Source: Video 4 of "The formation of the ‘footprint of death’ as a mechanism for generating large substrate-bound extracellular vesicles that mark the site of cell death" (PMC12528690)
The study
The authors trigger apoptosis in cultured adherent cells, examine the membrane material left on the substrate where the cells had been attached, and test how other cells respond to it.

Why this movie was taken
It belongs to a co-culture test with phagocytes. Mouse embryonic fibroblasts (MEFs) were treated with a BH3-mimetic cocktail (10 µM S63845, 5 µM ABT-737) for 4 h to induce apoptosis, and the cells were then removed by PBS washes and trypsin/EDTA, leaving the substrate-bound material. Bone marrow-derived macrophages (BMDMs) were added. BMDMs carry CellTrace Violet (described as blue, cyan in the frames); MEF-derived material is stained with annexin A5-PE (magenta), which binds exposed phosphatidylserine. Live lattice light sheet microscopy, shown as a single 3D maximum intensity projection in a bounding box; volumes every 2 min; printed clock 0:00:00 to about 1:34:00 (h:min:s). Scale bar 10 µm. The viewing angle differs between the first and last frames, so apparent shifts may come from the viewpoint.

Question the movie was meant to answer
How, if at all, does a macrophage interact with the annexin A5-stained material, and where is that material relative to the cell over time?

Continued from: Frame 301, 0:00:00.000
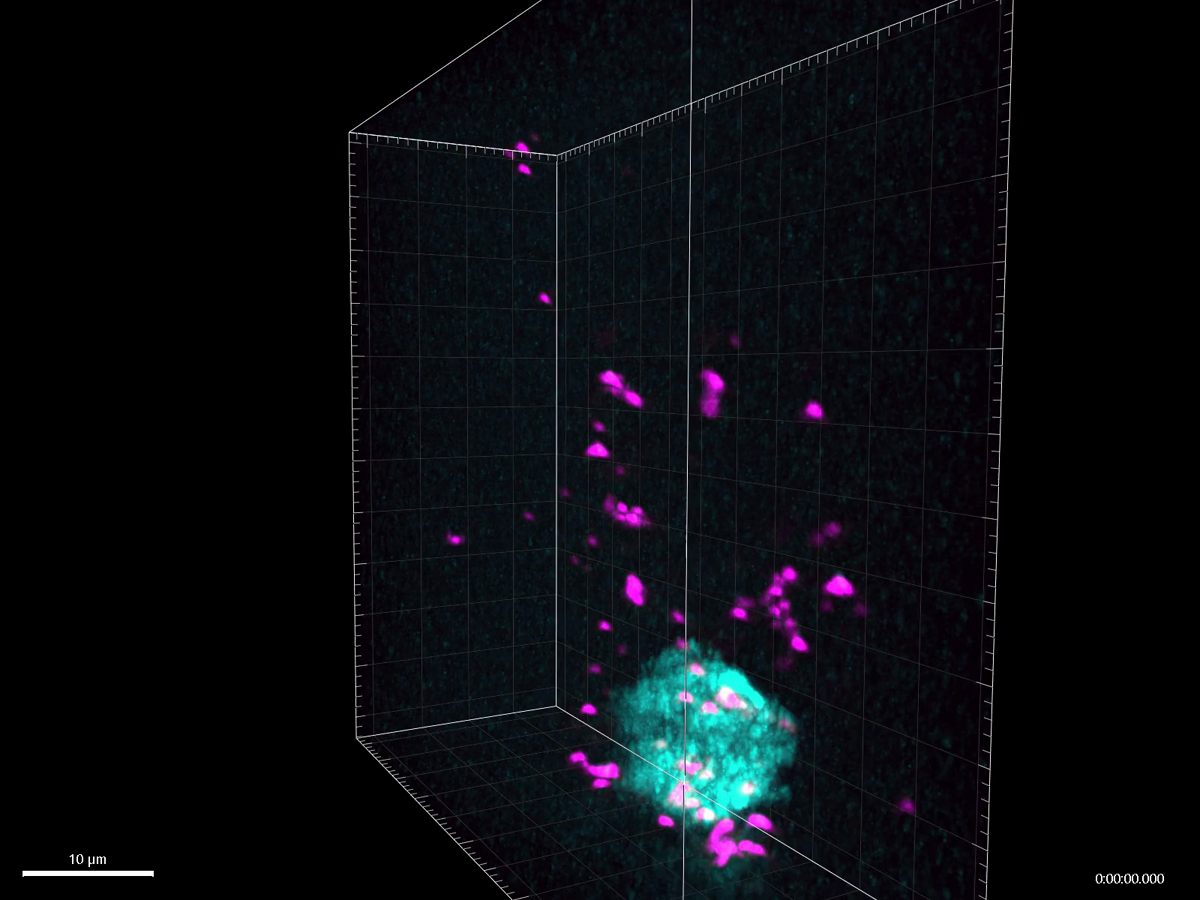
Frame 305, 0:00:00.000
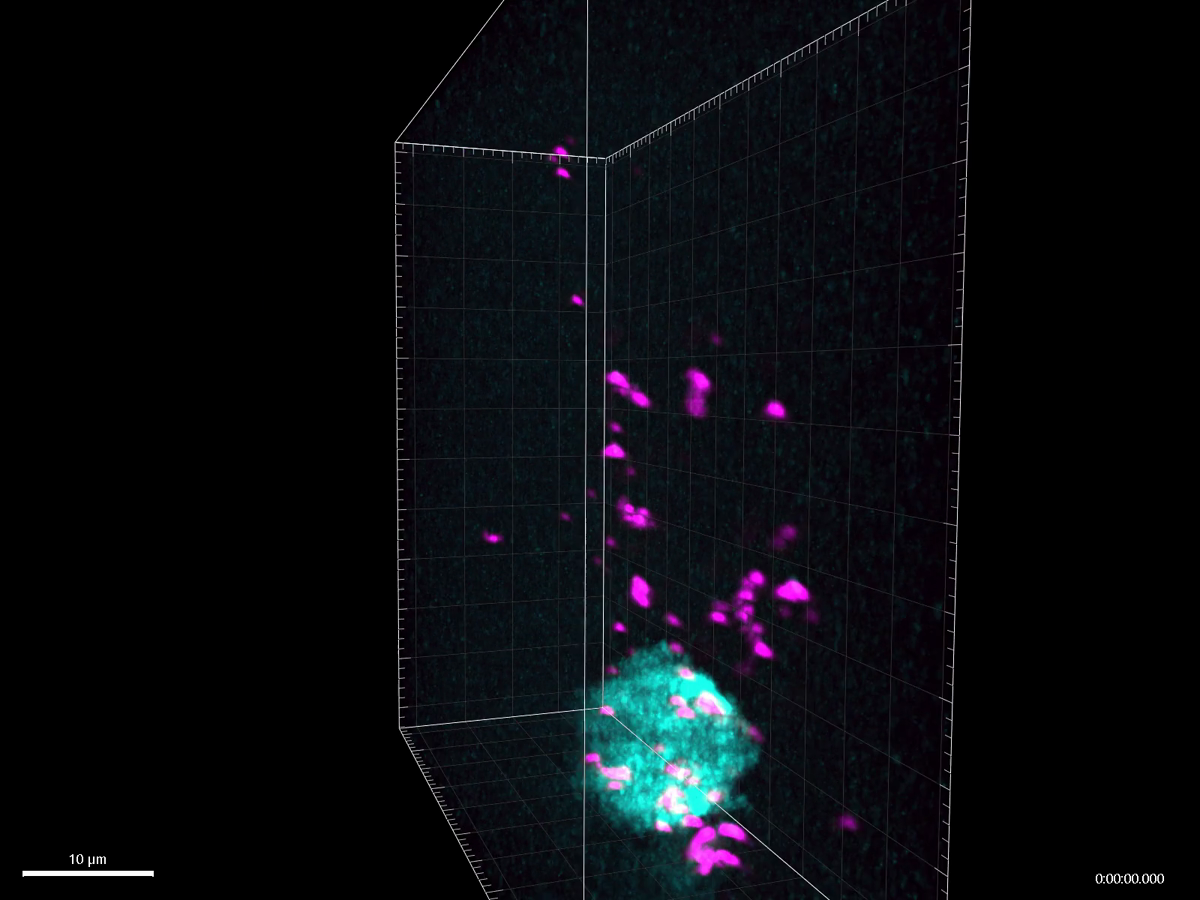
The macrophage has still not moved or gathered anything: the clock reads zero, and only the viewing angle changes. The stronger tilt swings the cell body across a branched remnant cluster and a punctum that previously lay just beside it, so both now appear to be "inside" the cell. Overlap in a projection is therefore no test of uptake.

The depth reading still holds. The large annexin A5-positive piece shifts with remnants in the substrate layer, while the CellTrace-bright region next to it slides past with the cell body. This bright region is probably thick cytoplasm or a ruffle standing above the piece, which fits a remnant at or under the cell's base. The bright spot in the lower body again shifts slightly more than the substrate-bound pieces around it, but less than the cell body. It probably sits a little above the substrate, and remains the best candidate for early cargo, whether held on the membrane or engulfed.

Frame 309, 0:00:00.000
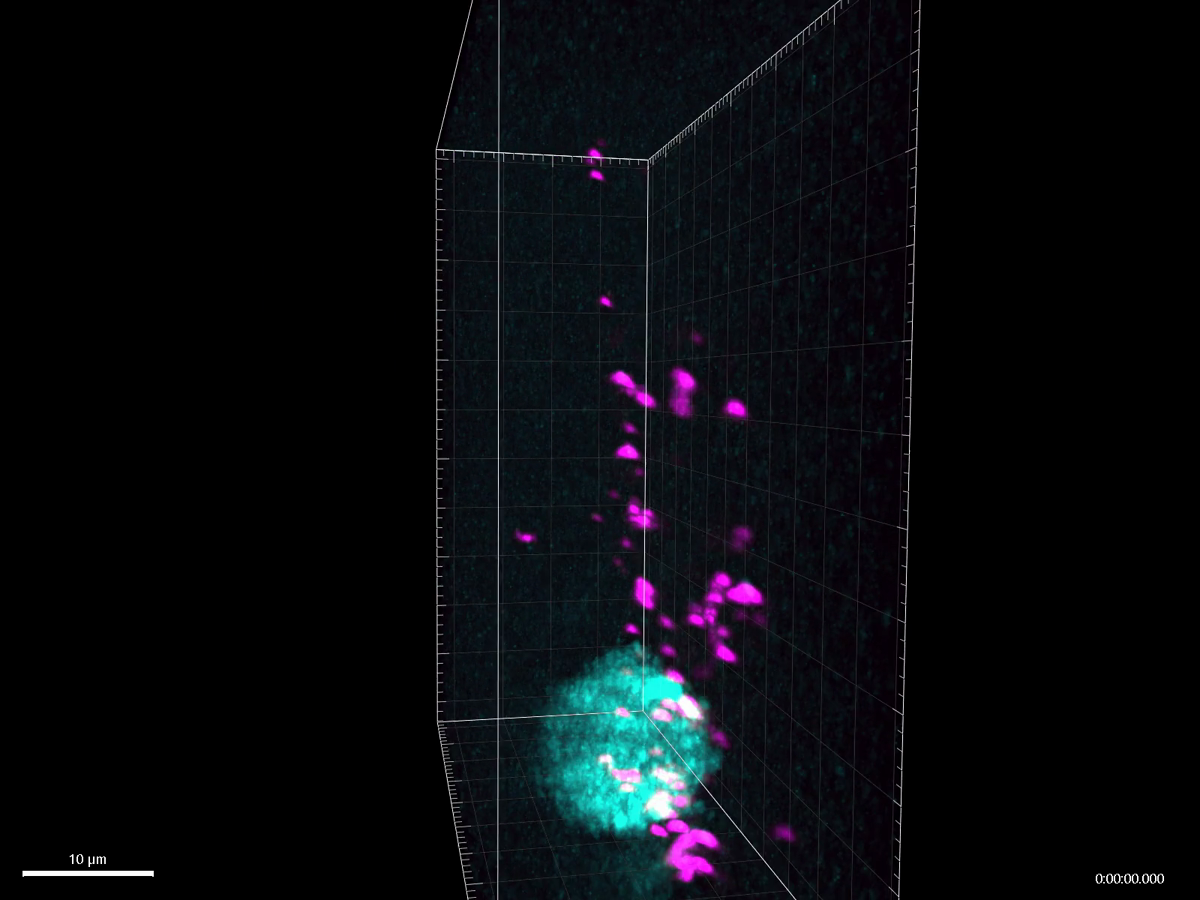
The macrophage and remnants are unchanged: the clock still reads zero while the viewpoint keeps turning, now closer to edge-on. The remnant layer is narrowing toward a thin sheet, and the cell body increasingly stands out to one side of it. This is the clearest sign so far of a tall, rounded macrophage with only its base at the substrate.

The part of the body farthest from the remnant layer contains no bright annexin A5-positive material, so most early overlap is probably contact at or beneath the base. The large piece and most spots across the cell still shift with the substrate layer. The bright spot in the lower body and a small punctum beside it again shift slightly toward the cell, by about 1 µm or less, and may sit just above the substrate. The spot's stronger overlap with CellTrace comes from thick cytoplasm sliding across it, so it is not evidence of uptake.

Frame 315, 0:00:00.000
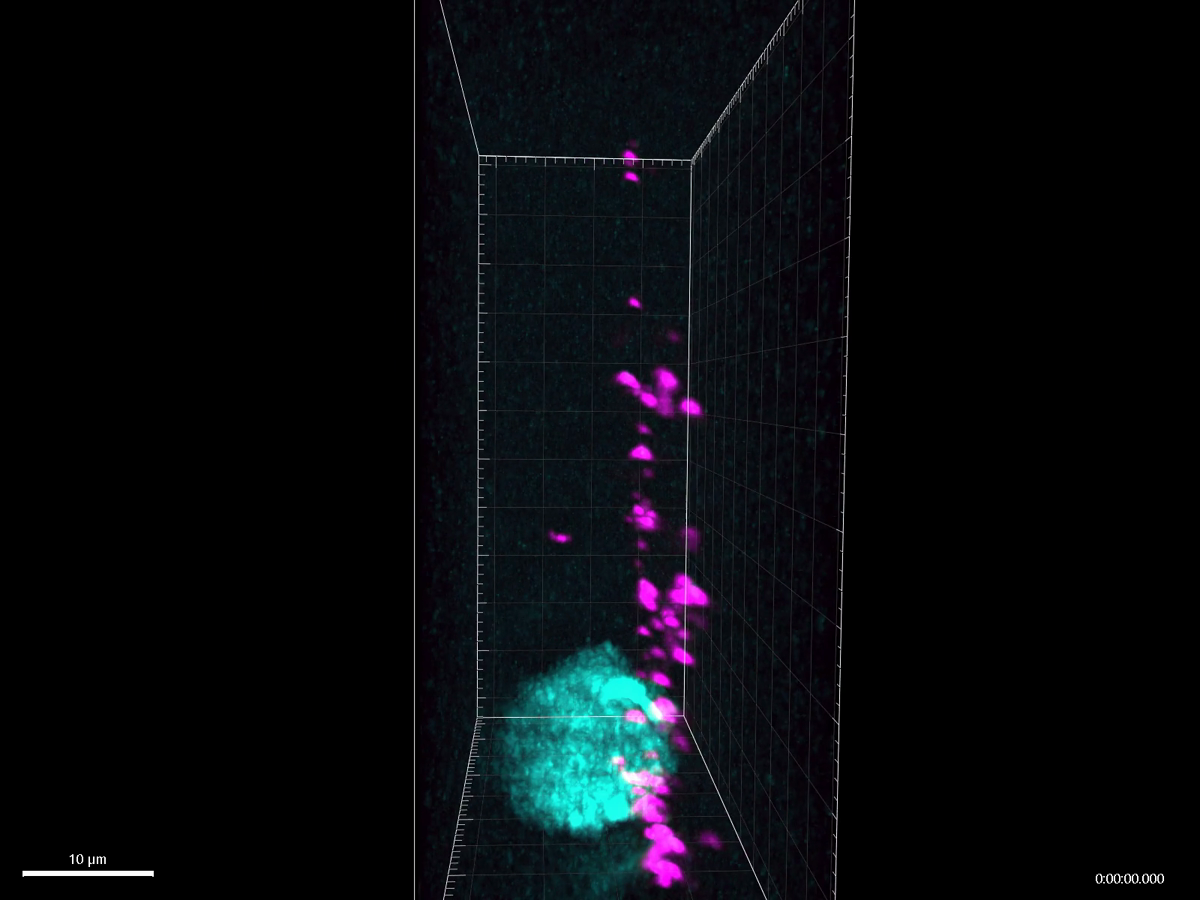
The macrophage and remnants are still unchanged at clock zero, but the nearly edge-on view now shows their arrangement directly. The remnants form a narrow sheet along one side of the cell, while the body rises about 12–13 µm from it, nearly as tall as it is wide. Almost all overlapping annexin A5-positive material lies along the basal face, so the macrophage begins mostly in contact with the remnants rather than loaded with them.

The CellTrace-bright cytoplasm tapers toward the large piece at the base. This could be a ruffle or actin-rich protrusion gripping the piece that is later picked up, but no engulfing cup is resolved.

The brightest overlapping spot in the lower body loses much of its CellTrace overlap and falls close to the sheet, so the earlier notes overrated it as cargo. A small punctum about 2 µm above the sheet is now the better candidate. Another piece lies roughly 6 µm above the sheet, well away from the cell, so height alone does not prove uptake.

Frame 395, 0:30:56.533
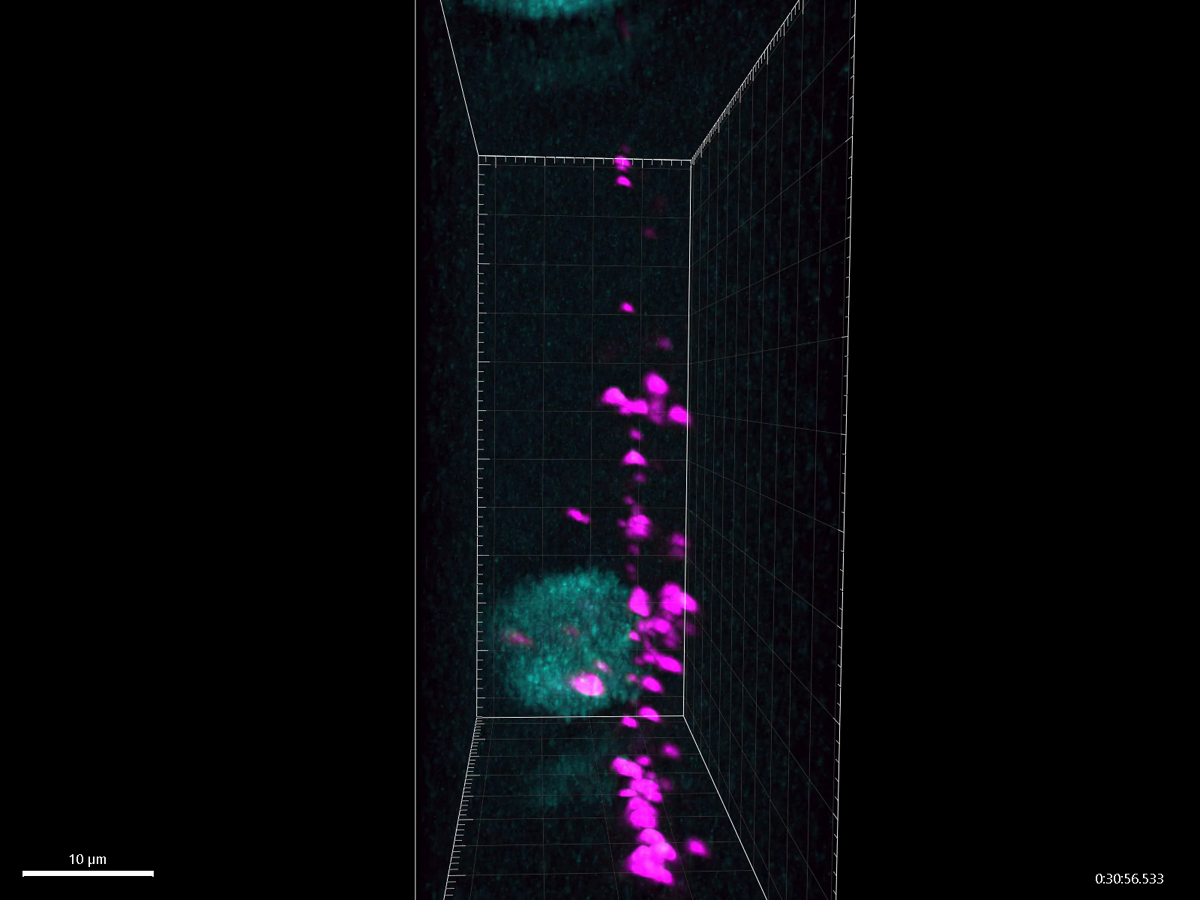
The macrophage is now lifting remnants off the substrate and carrying them upward. With time running again in this side view, the bright protrusion at its base is gone by the next volume, at 2 min. From then on a small annexin A5-positive piece rides on the cell's margin, mostly about 4–5 µm above the remnant sheet, and moves with it, so early pickup begins at the cell's edge. A brighter body that seems to lie deep in the cell at about 14 min is probably not cargo: it is gone two minutes later, and the face-on view of the same moment shows a matching piece about 7 µm clear of the cell, drifting free.

Between about 22 and 31 min the cell glides some 6 µm along the sheet, mostly in one step at 28–30 min. In that step the large piece leaves its site, and a bright body 2–3 µm across, probably that piece, now sits about 4 µm up. Seen face-on, it lies close to the cell's trailing edge, so it may still be held in a membrane fold or a forming actin-driven cup rather than a sealed phagosome. A fainter body lies near the top, 9–10 µm up.

Most remnants stay attached. A second CellTrace-positive cell arrives at the far end.

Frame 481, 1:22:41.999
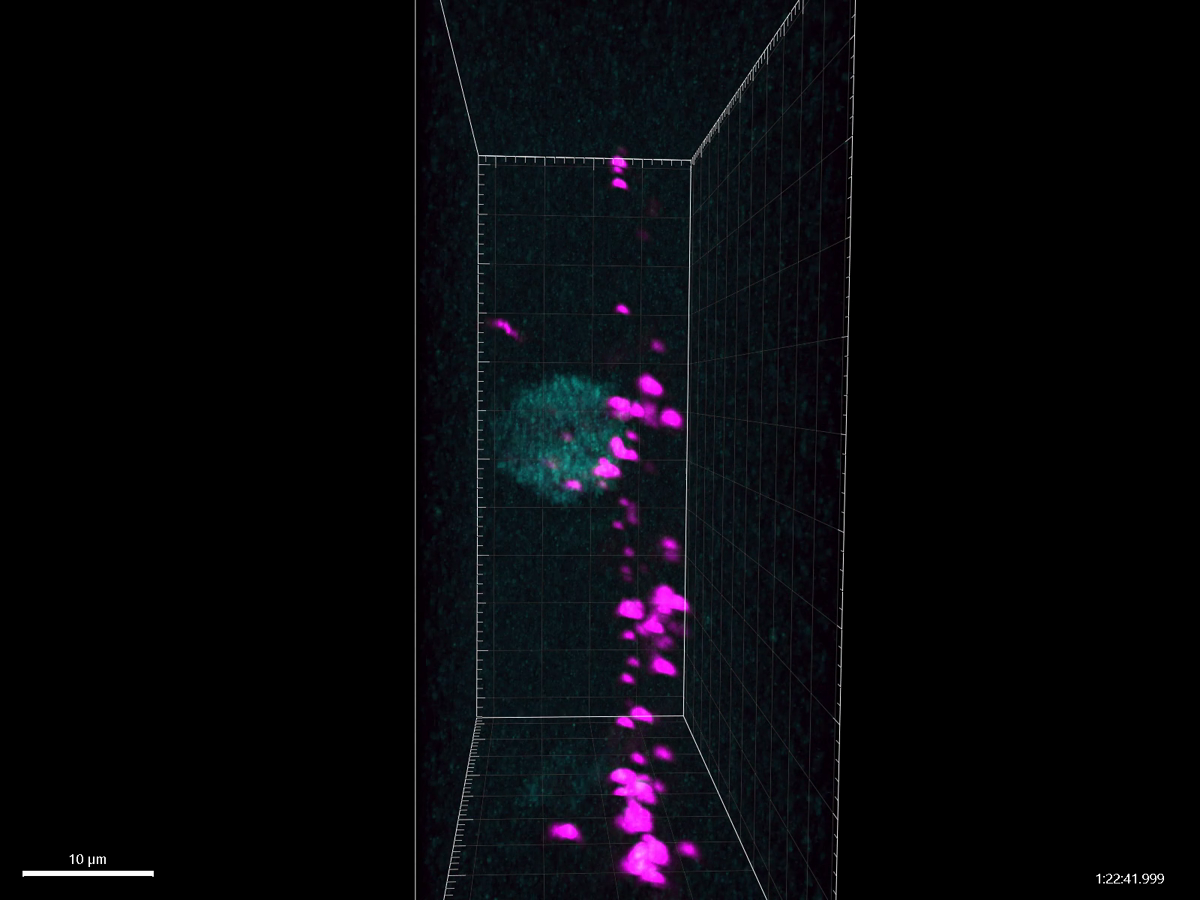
The macrophage reworks its first cargo, moves on, and pulls further remnants off the substrate. Between about 31 and 52 min the cell barely advances, while the large annexin A5-positive body inside its outline stretches and thins. By 56 min there are several smaller bodies instead, and by 1:05 some lie at the trailing side, 5–8 µm above the remnant sheet. Phagosome fission could do this, as could tearing of membrane held on the surface. Some of the small bodies are probably newly collected, because two puncta under the cell leave their sites at 52–54 min.

The cell jumps about 7 µm between 52 and 56 min, then advances more slowly. It reaches the beaded cluster, still at its site at 1:05. By 1:10 a bright piece of it stands about 3 µm up within the cell's outline, and at 1:14 a peaked mass has a beaded tail running back to the sheet, strong evidence of upward pulling, probably by actin. Earlier cargo remains separate, weakening the suggestion that it had merged with this mass. By 1:22 the cluster has left its site, but the brightest pieces sit near the cell's base, so uptake looks incomplete.

The larger cell passes without lifting the branched remnants it overlaps.

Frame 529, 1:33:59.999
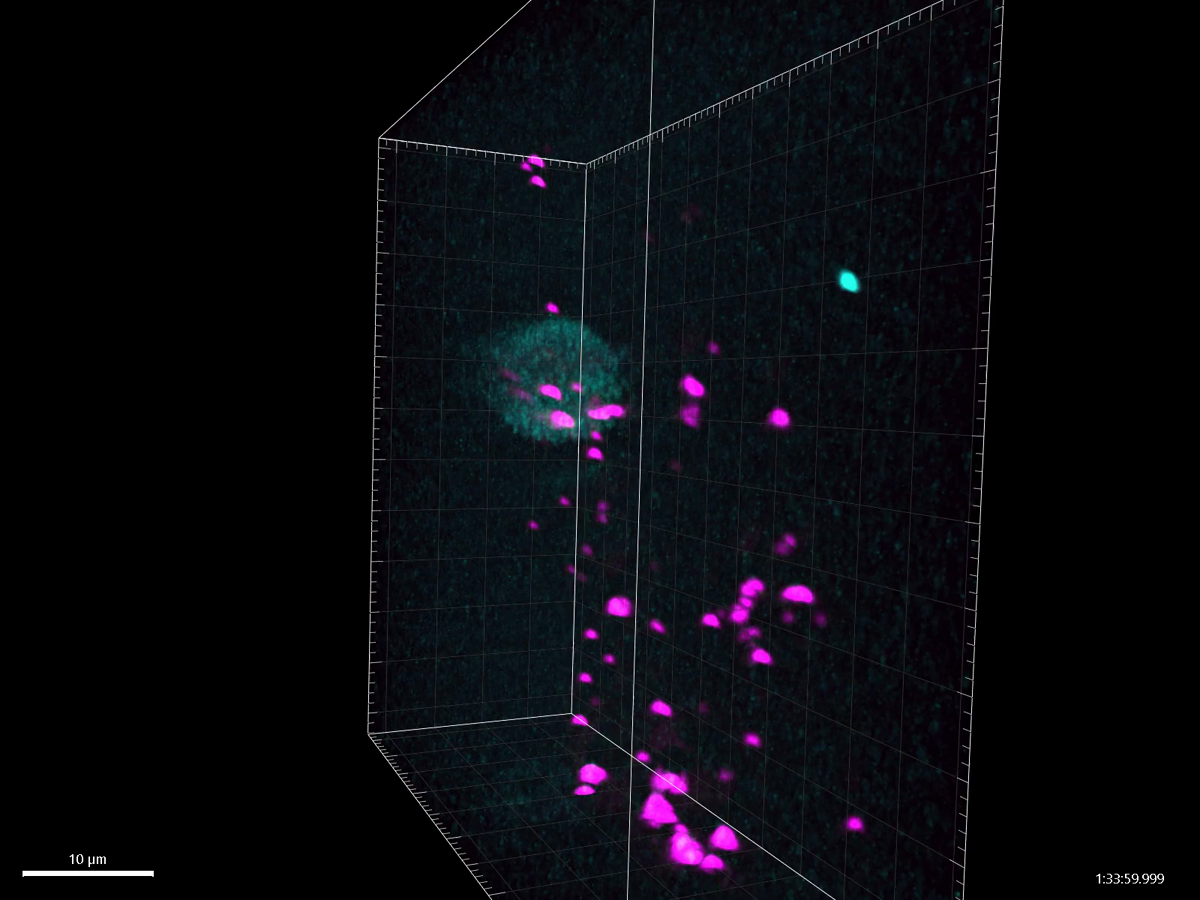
The macrophage draws the second remnant up off the substrate into its body while moving on, so the uptake that looked incomplete at 1:22 has advanced. Annexin A5-positive pieces near the base move inside its outline by 1:27. Another punctum at the base, stretched slightly upward at 1:22, has shrunk to about half its size by 1:30, probably because part was torn off and taken along. By 1:32, as the cell gains about 4 µm, two bright bodies sit on its trailing side with fainter ones deeper. Small puncta left behind suggest that some adhesions held.

The clock then stops at 1:34 while the viewpoint turns. Edge-on, the remnants collapse into a thin sheet, with the bright cargo about 4 µm above it and fainter pieces 7–8 µm up. The cargo stays within the cell's outline as the view opens, which favours phagosomes, although tightly held surface cargo is not excluded. Two bright pieces that seemed beside the base separate widely from the cell, so they are distant remnants rather than cargo.

A small CellTrace-bright body, probably a cell fragment, lies at substrate level well away from the macrophage.

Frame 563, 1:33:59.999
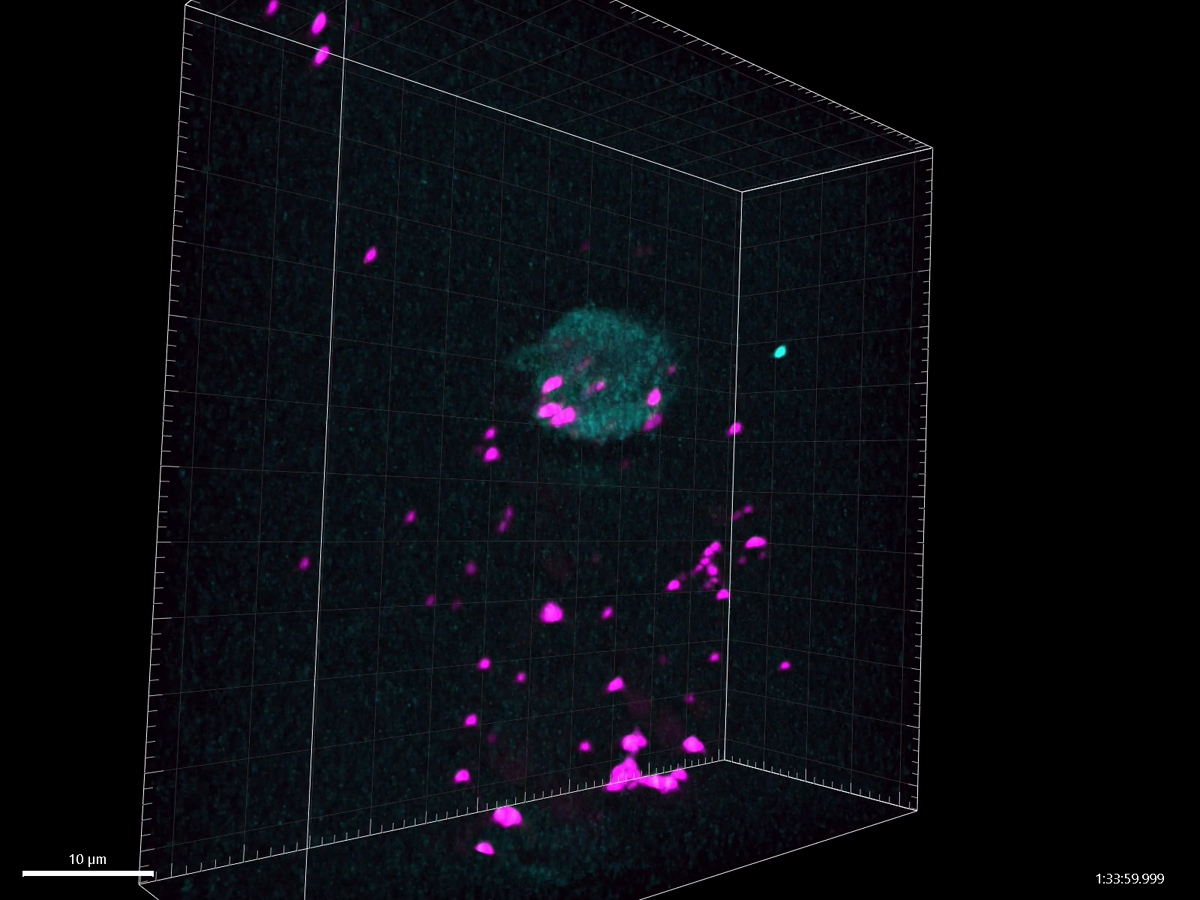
The macrophage has not moved or taken up anything more, because the clock stays at 1:34 while the viewpoint swings through face-on to the opposite side. The turn sorts its cargo by depth. Two annexin A5-positive pieces and a small punctum stay within the cell's outline and shift much less against it than the substrate-bound puncta just beside the cell. They therefore probably lie well above the substrate, in phagosomes or in tight membrane folds. The small punctum lies closest to the cell's centre, which makes it the hardest of the three to explain as surface-held.

A third bright piece crosses almost the whole cell base, from one edge toward the other, though not as far as those puncta shift. It probably sits low, near the basal membrane, and its uptake may be incomplete.

A pair of remnants well clear of the cell face-on now overlaps it, confirming that this pair is not cargo. The branched, beaded array remains in the substrate layer, so clearance is still local.

